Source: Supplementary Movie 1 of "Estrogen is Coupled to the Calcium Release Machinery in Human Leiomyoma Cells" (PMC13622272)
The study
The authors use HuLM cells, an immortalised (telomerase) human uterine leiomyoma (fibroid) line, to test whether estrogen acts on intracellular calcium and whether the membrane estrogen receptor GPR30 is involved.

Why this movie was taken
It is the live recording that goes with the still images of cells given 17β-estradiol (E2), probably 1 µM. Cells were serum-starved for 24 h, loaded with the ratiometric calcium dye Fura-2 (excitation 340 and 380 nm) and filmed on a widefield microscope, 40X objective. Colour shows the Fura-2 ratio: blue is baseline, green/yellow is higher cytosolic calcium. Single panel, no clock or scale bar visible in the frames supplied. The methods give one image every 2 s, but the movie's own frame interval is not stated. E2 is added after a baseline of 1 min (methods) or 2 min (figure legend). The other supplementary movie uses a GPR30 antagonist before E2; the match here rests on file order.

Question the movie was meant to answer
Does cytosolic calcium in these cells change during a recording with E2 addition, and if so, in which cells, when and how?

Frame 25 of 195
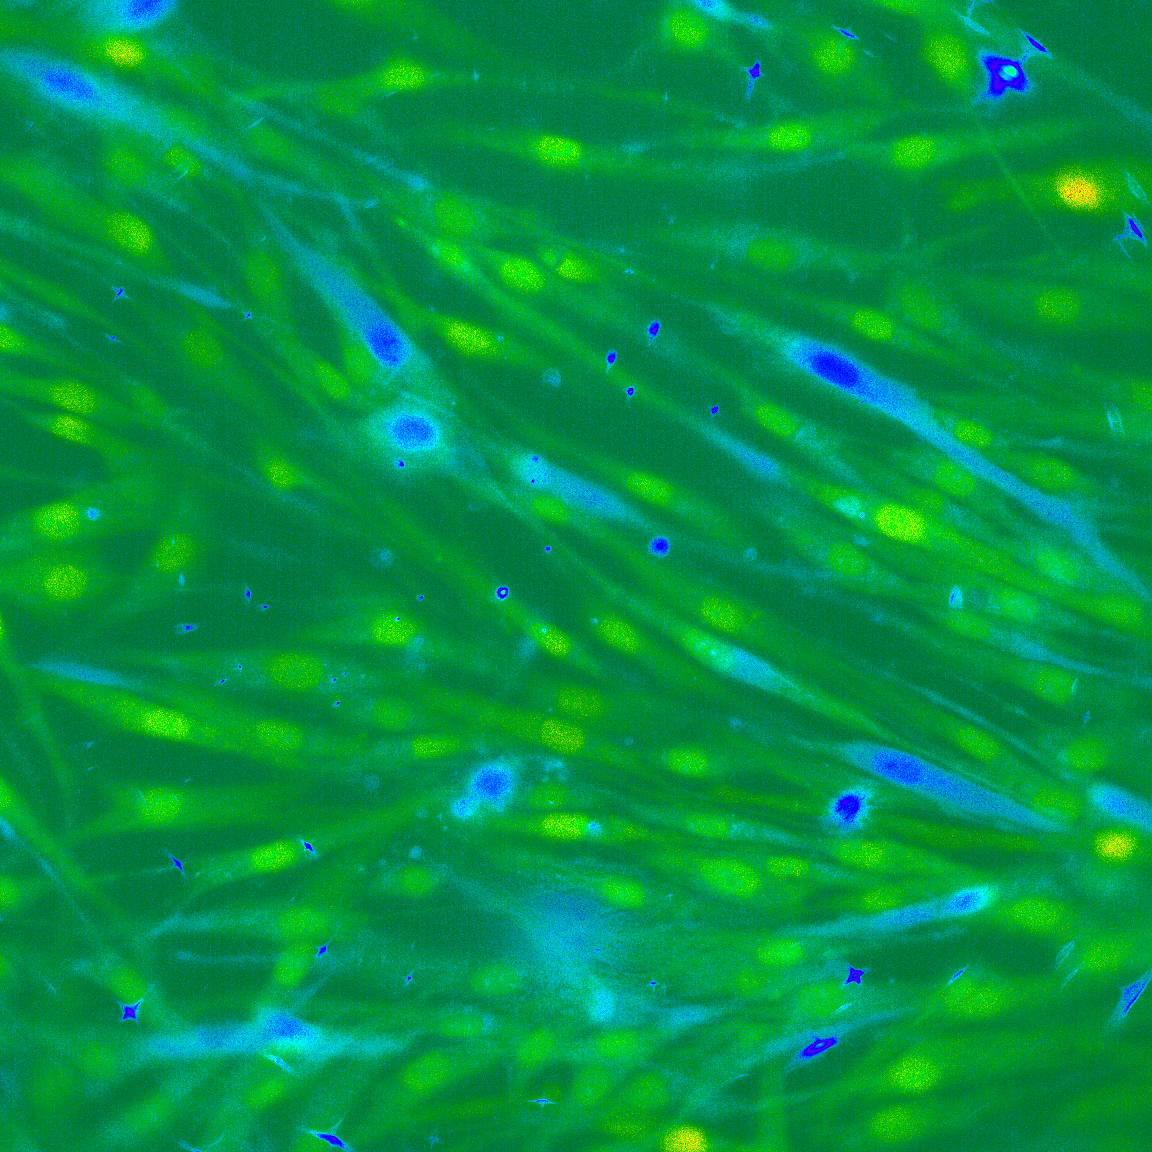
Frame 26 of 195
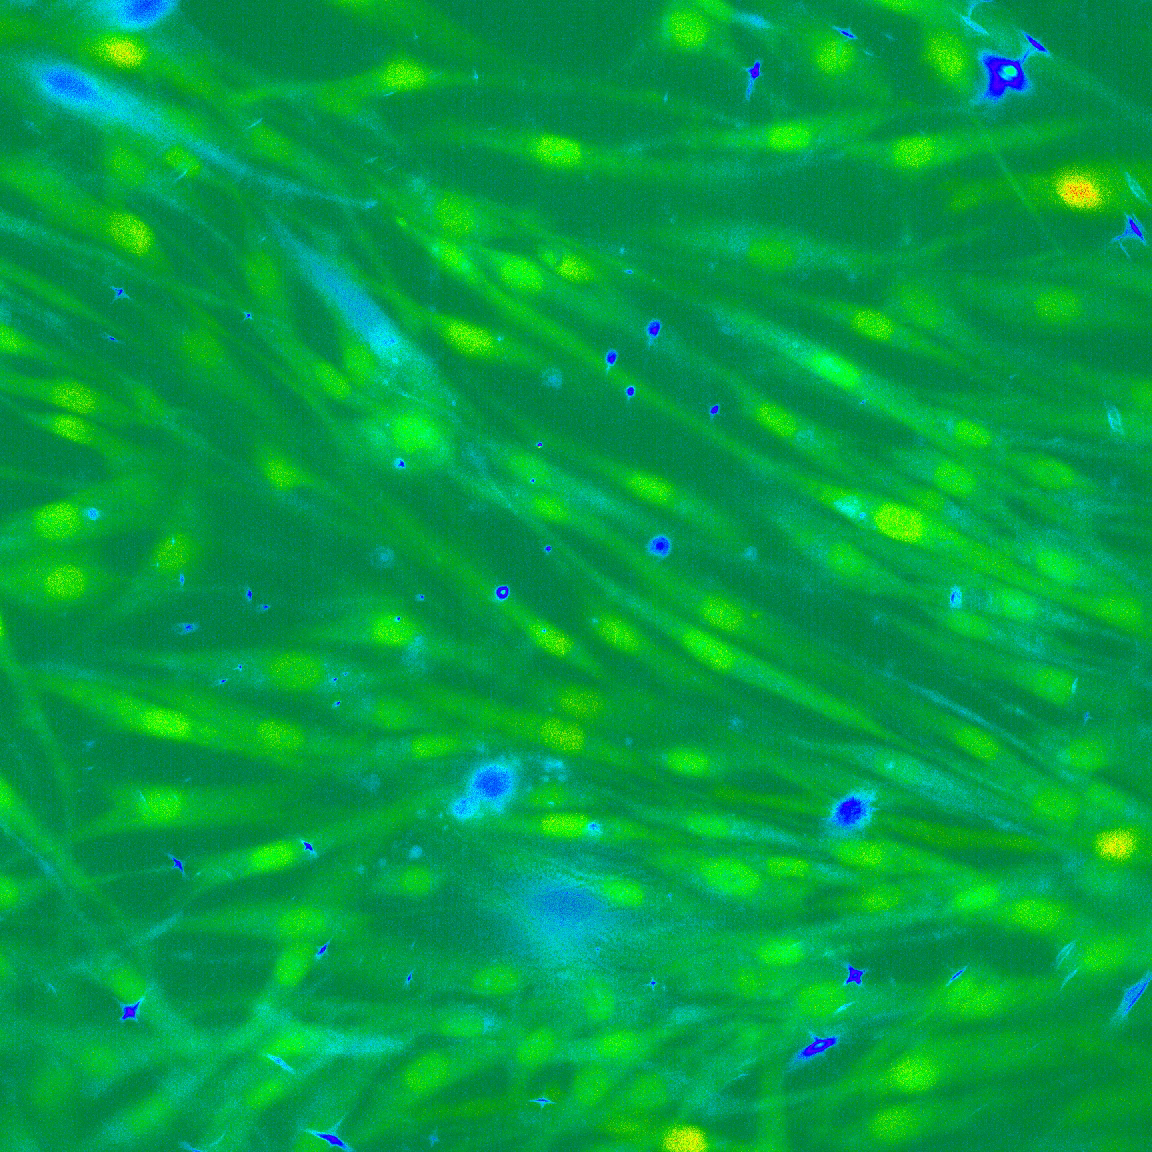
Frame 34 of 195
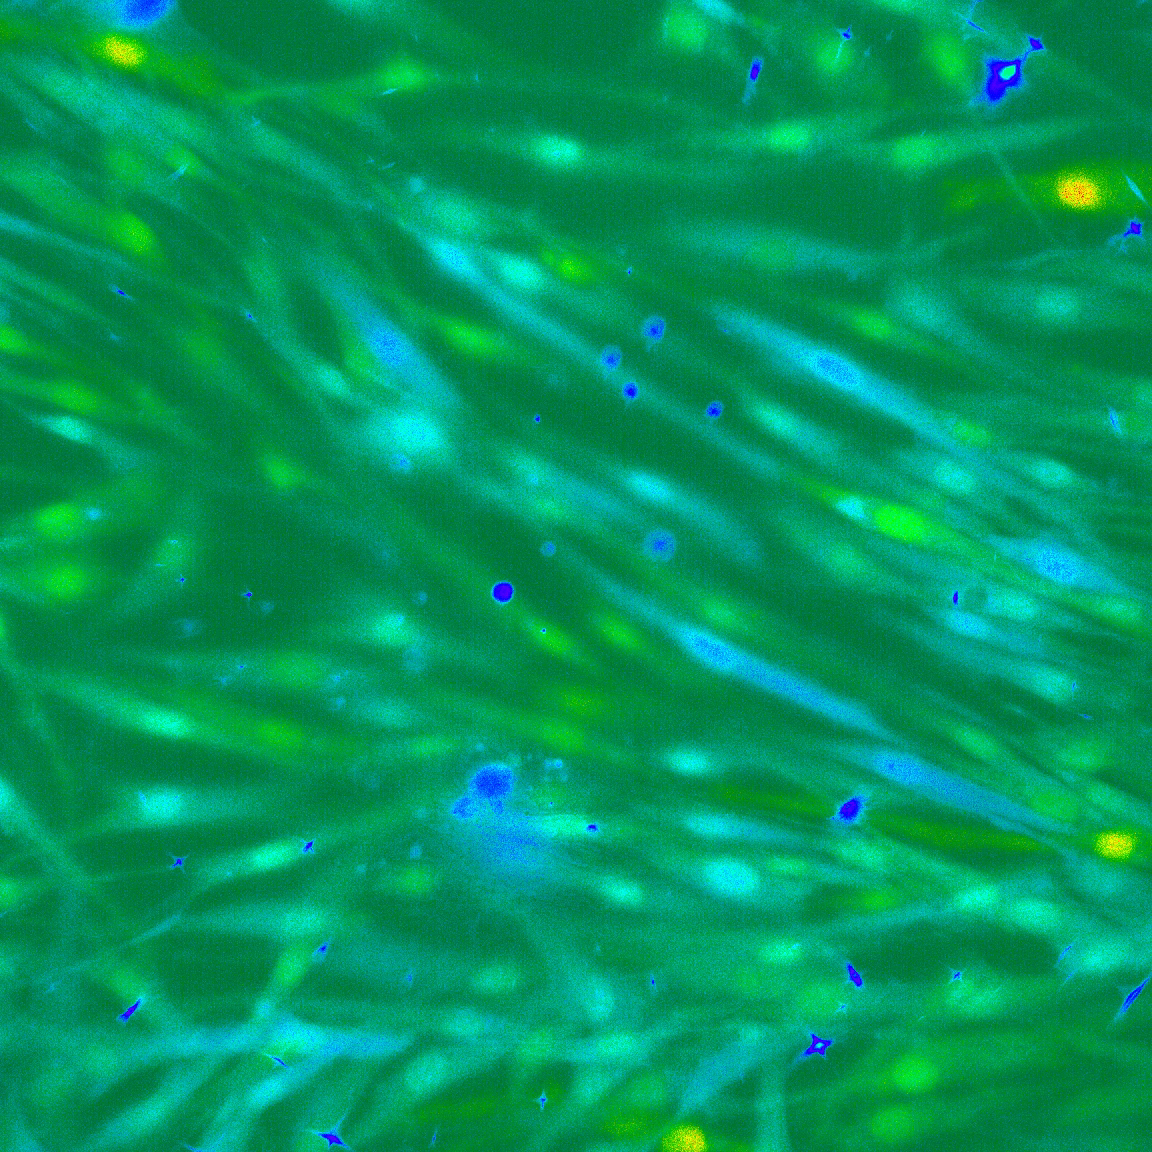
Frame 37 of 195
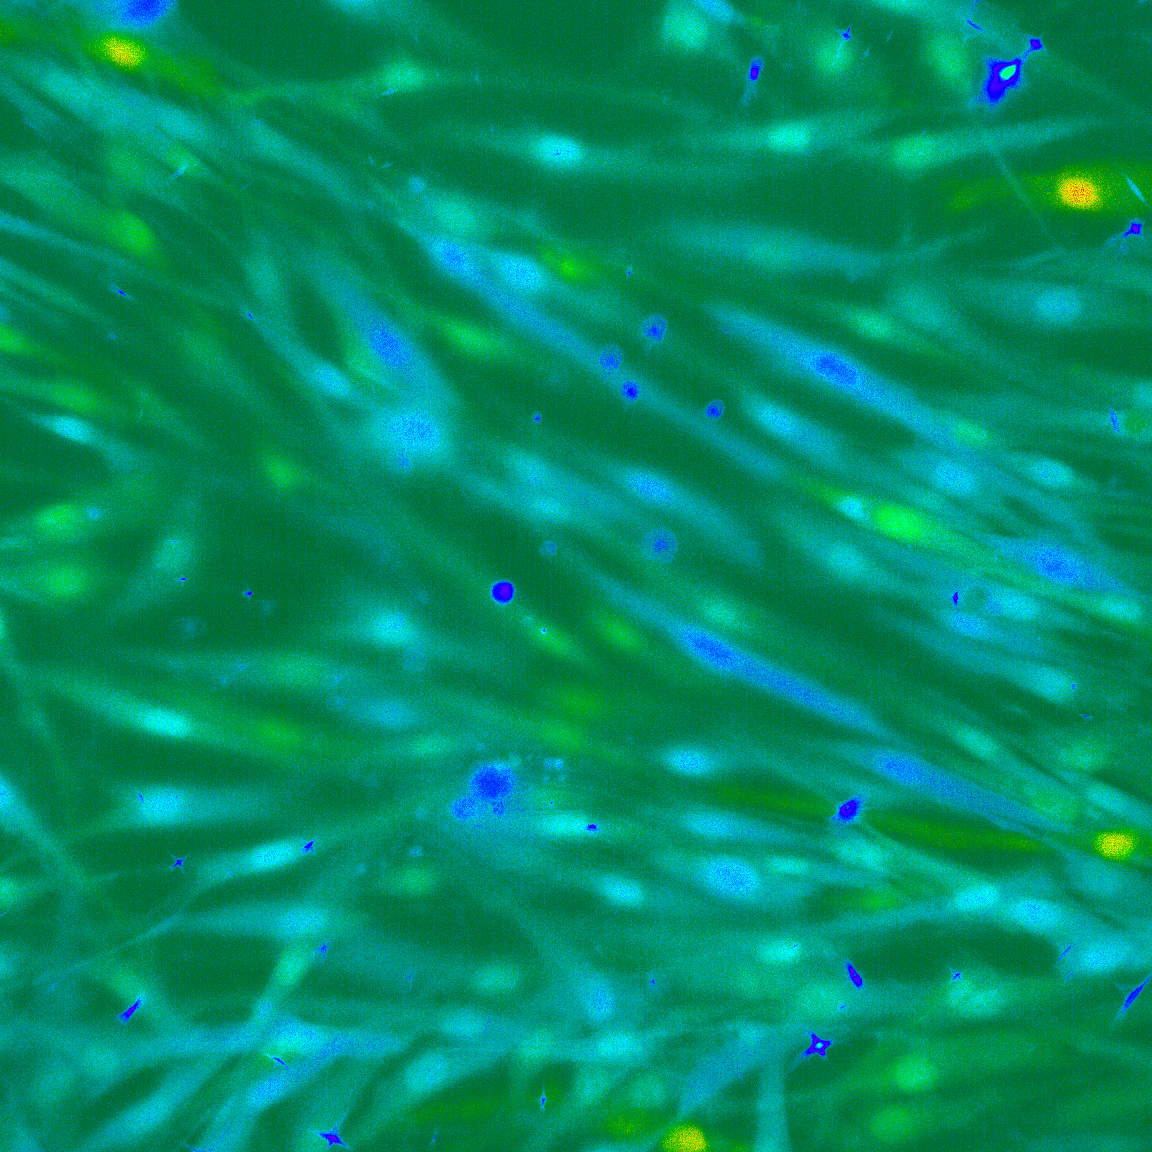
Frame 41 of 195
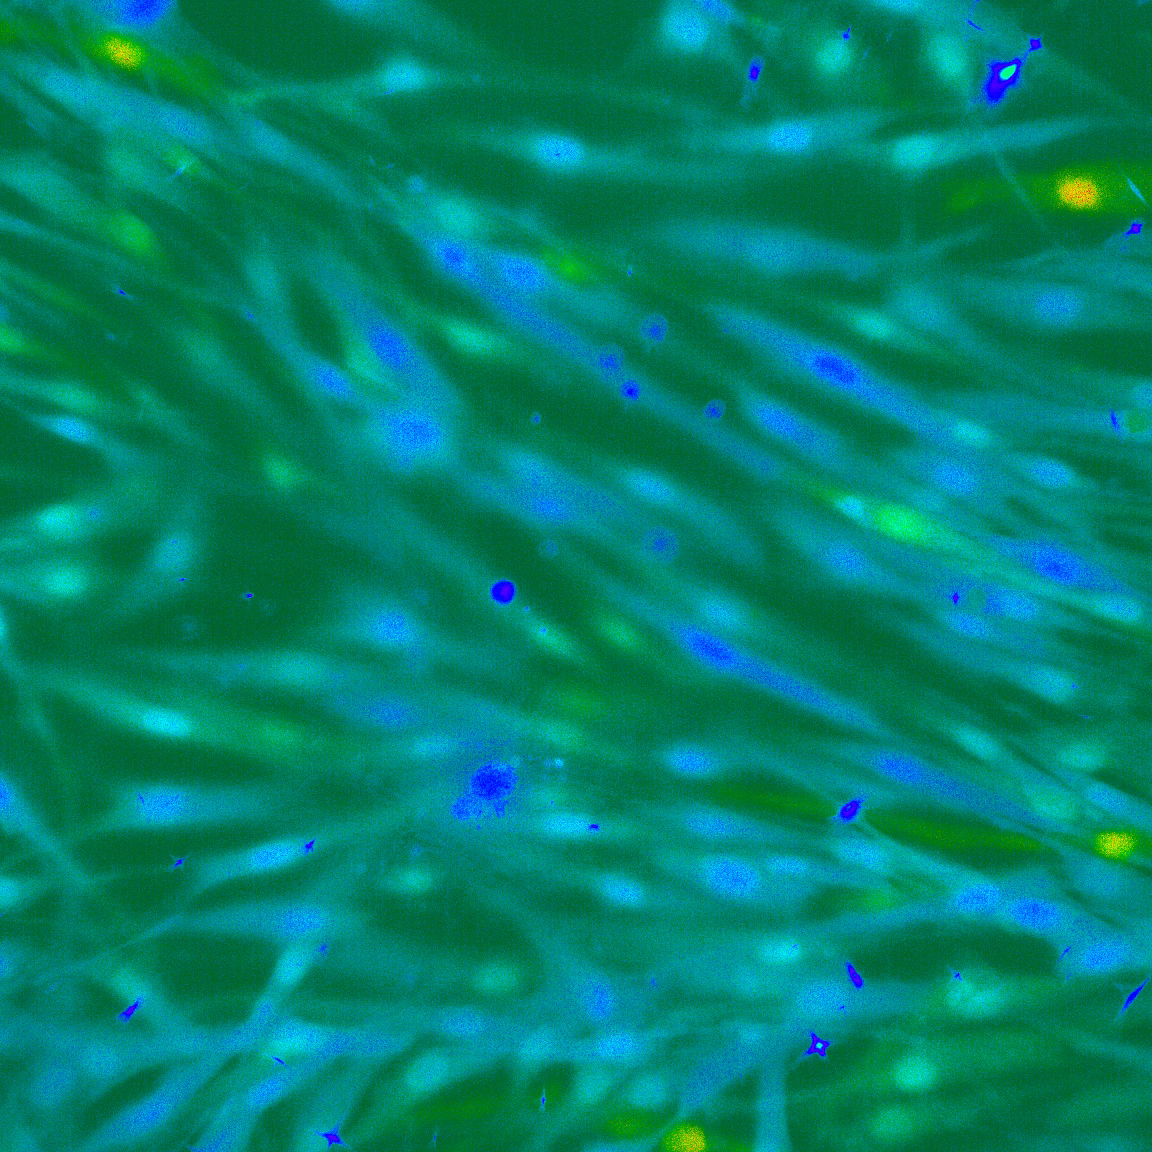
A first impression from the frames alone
Repeat-firing cells seem to be slow oscillators whose intervals lengthen. Frames, matched by position: the broad cell is raised at 25, near 55, near 98 and near 177 (intervals about 30, 43 and 79 frames). The slender central spindle is raised at 25, about 73 and about 126-128, then not again by 195 (about 48, 54, then over 67). The left-edge cell is raised at 25, 56, 82 and about 136 (about 31, 26 and 54). The notes describe the events but not per-cell intervals. Known elsewhere: IP3-linked calcium spike frequency often falls as stimulation falls or desensitises. Inference: the falling population activity may come from individual cells slowing down, not only from cells dropping out.

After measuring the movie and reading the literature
Repeat calcium spikes come further apart with time
In one film of fibroid cells given estrogen, 6 of the 7 cells that clearly gave three later calcium spikes waited longer before the third than before the second, a slowing already known for other calcium-signalling drugs and seen here in too few spikes per cell to call it a clock.

The cause of the effect cannot be tested here: there is no washout, dose step, vehicle movie or second estradiol recording, and no cell gives more than three detected spikes after the global rise. What follows is about timing in one film.

After the rise at frame 25, most traced cells fire once or not at all. The three cells picked by the first reader do what was described: the broad cell peaks at 55, 99 and 177, the left-edge cell at 54, 81 and 137, the spindle at 73 and 127, with no missed spikes in the traces.

Across 222 nuclei, 7 cells fire three times and the last interval is longer in 6; at a low threshold it is 10 of 11. The exception is a near tie, 49 and 48. Short recordings favour such patterns, so I reassigned the same event times among cells. This null gives lengthening in about 55% of complete sequences, against 86-91%, with p about 0.01 at the low threshold but 0.11 and 0.21 at strict ones. In the count that includes unfinished intervals the null already gives 82% of cells, against 95%. Over 16 analysis settings lengthening is 80-100%, but 5 settings miss p=0.05. The direction is firm, the sample thin.

Artefacts do not carry it. Late frames blurred as the soft-focus ones still yield 42 of 44 events, and compressing later time two-fold leaves 6 of 7 and 10 of 11. Events also widen, in 23 of 26 cells, including 9 of 10 whose first event comes at frame 70 or later.

The inference, that cells slow rather than only drop out, is partly supported. Of 46 early-firing cells 30 fire again, but 16 do not, and 32 cells fire only late. Repeaters show a burst, a lull and a partial return, so a single long gap fits as well as progressive slowing. 'Oscillator' is unsupported. Amplitude does not fall, which speaks against simple store depletion.

The other movie, taken as antagonist plus estradiol, has no repeat-firing cell among 188 at the same settings, so it cannot test intervals.

The paper counts events per cell but describes no intervals in its text or legends; none of its figures could be opened. Interval lengthening after stimulation is established as cumulative refractoriness, is seen under carbachol, and broadening within a series is known in modified HEK cells. What remains new is estradiol and the fibroid cell line: an ordinary adaptation pattern in a new setting.

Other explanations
1. Selection and finite window under a common falling event rate. It supplies most of the censored-count effect (0.82 of 0.95), and is not excluded at strict thresholds; it under-predicts complete sequences in every setting (51-61% against 80-100%). 22%.
2. A field-wide lull, then a late return, sets the last interval. Neighbouring late events are not synchronised (p=0.83, 0.71), so no local wave, but a field-wide lull is not excluded. 12%.
3. Frame interval changed near the refocus (117-121), since events also widen. If later time is compressed 2x, 6/7 and 10/11 still lengthen; 2.5x, 5/7 and 9/11. Broadening begins before 119 (medians 8.2 to 12.4), and the broad cell's event at 177 is no wider than at 55. Not sole cause; 3%, but a contribution to the widening is possible (median ratio 1.99).
4. Missed events under soft focus (about 40-119). Blurred late frames still yield 42 of 44 events, unblurred 43 of 44; even 35 of 44 at extreme blur. 2%.
5. Neighbour bleed-through or split cells. Strict merging (250 px) leaves 5 of 5 longer. It does create some false repeats: a cell at (788,864) shows small bumps at the broad cell's times. 1%.

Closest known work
Nearest: PMC10754692 (opened), Ramlow, Falcke & Lindner 2023: on stimulation, interspike intervals often gradually increase ('cumulative refractoriness'), in many cell types, modelled by ER depletion and fitted to HEK cells. Same: within-cell lengthening after stimulus onset. Differs: HEK cells, long sequences, constant known stimulus; it also says amplitude falls during the transient, which I do not see.
PMC12373179 (opened): HEK293 under carbachol; changes of average interval through a spike train attributed to receptor desensitisation and other slow processes.
PMC12341962 (opened): STIM1/2-knockout HEK293 cells; broad spikes emerging after fast spikes in one series. Resembles the widening; different genotype and agonist.
PMC9478493 (opened, passages): histamine in WI-38 fibroblasts, peak then oscillations; no interval trend in passages read.
PMC6928052 (opened, passages): GPER releases stored Ca2+ in SH-SY5Y; no interval analysis in passages read.
Left as new: only the ligand and cell type (estradiol, leiomyoma line); none found in checks.

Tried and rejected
Frame-rate change as sole cause; missed events from blur; xy drift (at most 0.2 binned px); synchrony of neighbours; peak versus onset timing; subtraction of the population decline; four duplicate-merging rules. Frame 25 was not used as a spike: the field goes to near-peak between two frames, dim background brightens, and a pause at addition cannot be excluded. A constant-interval clock with dropout fits only the one exception cell.

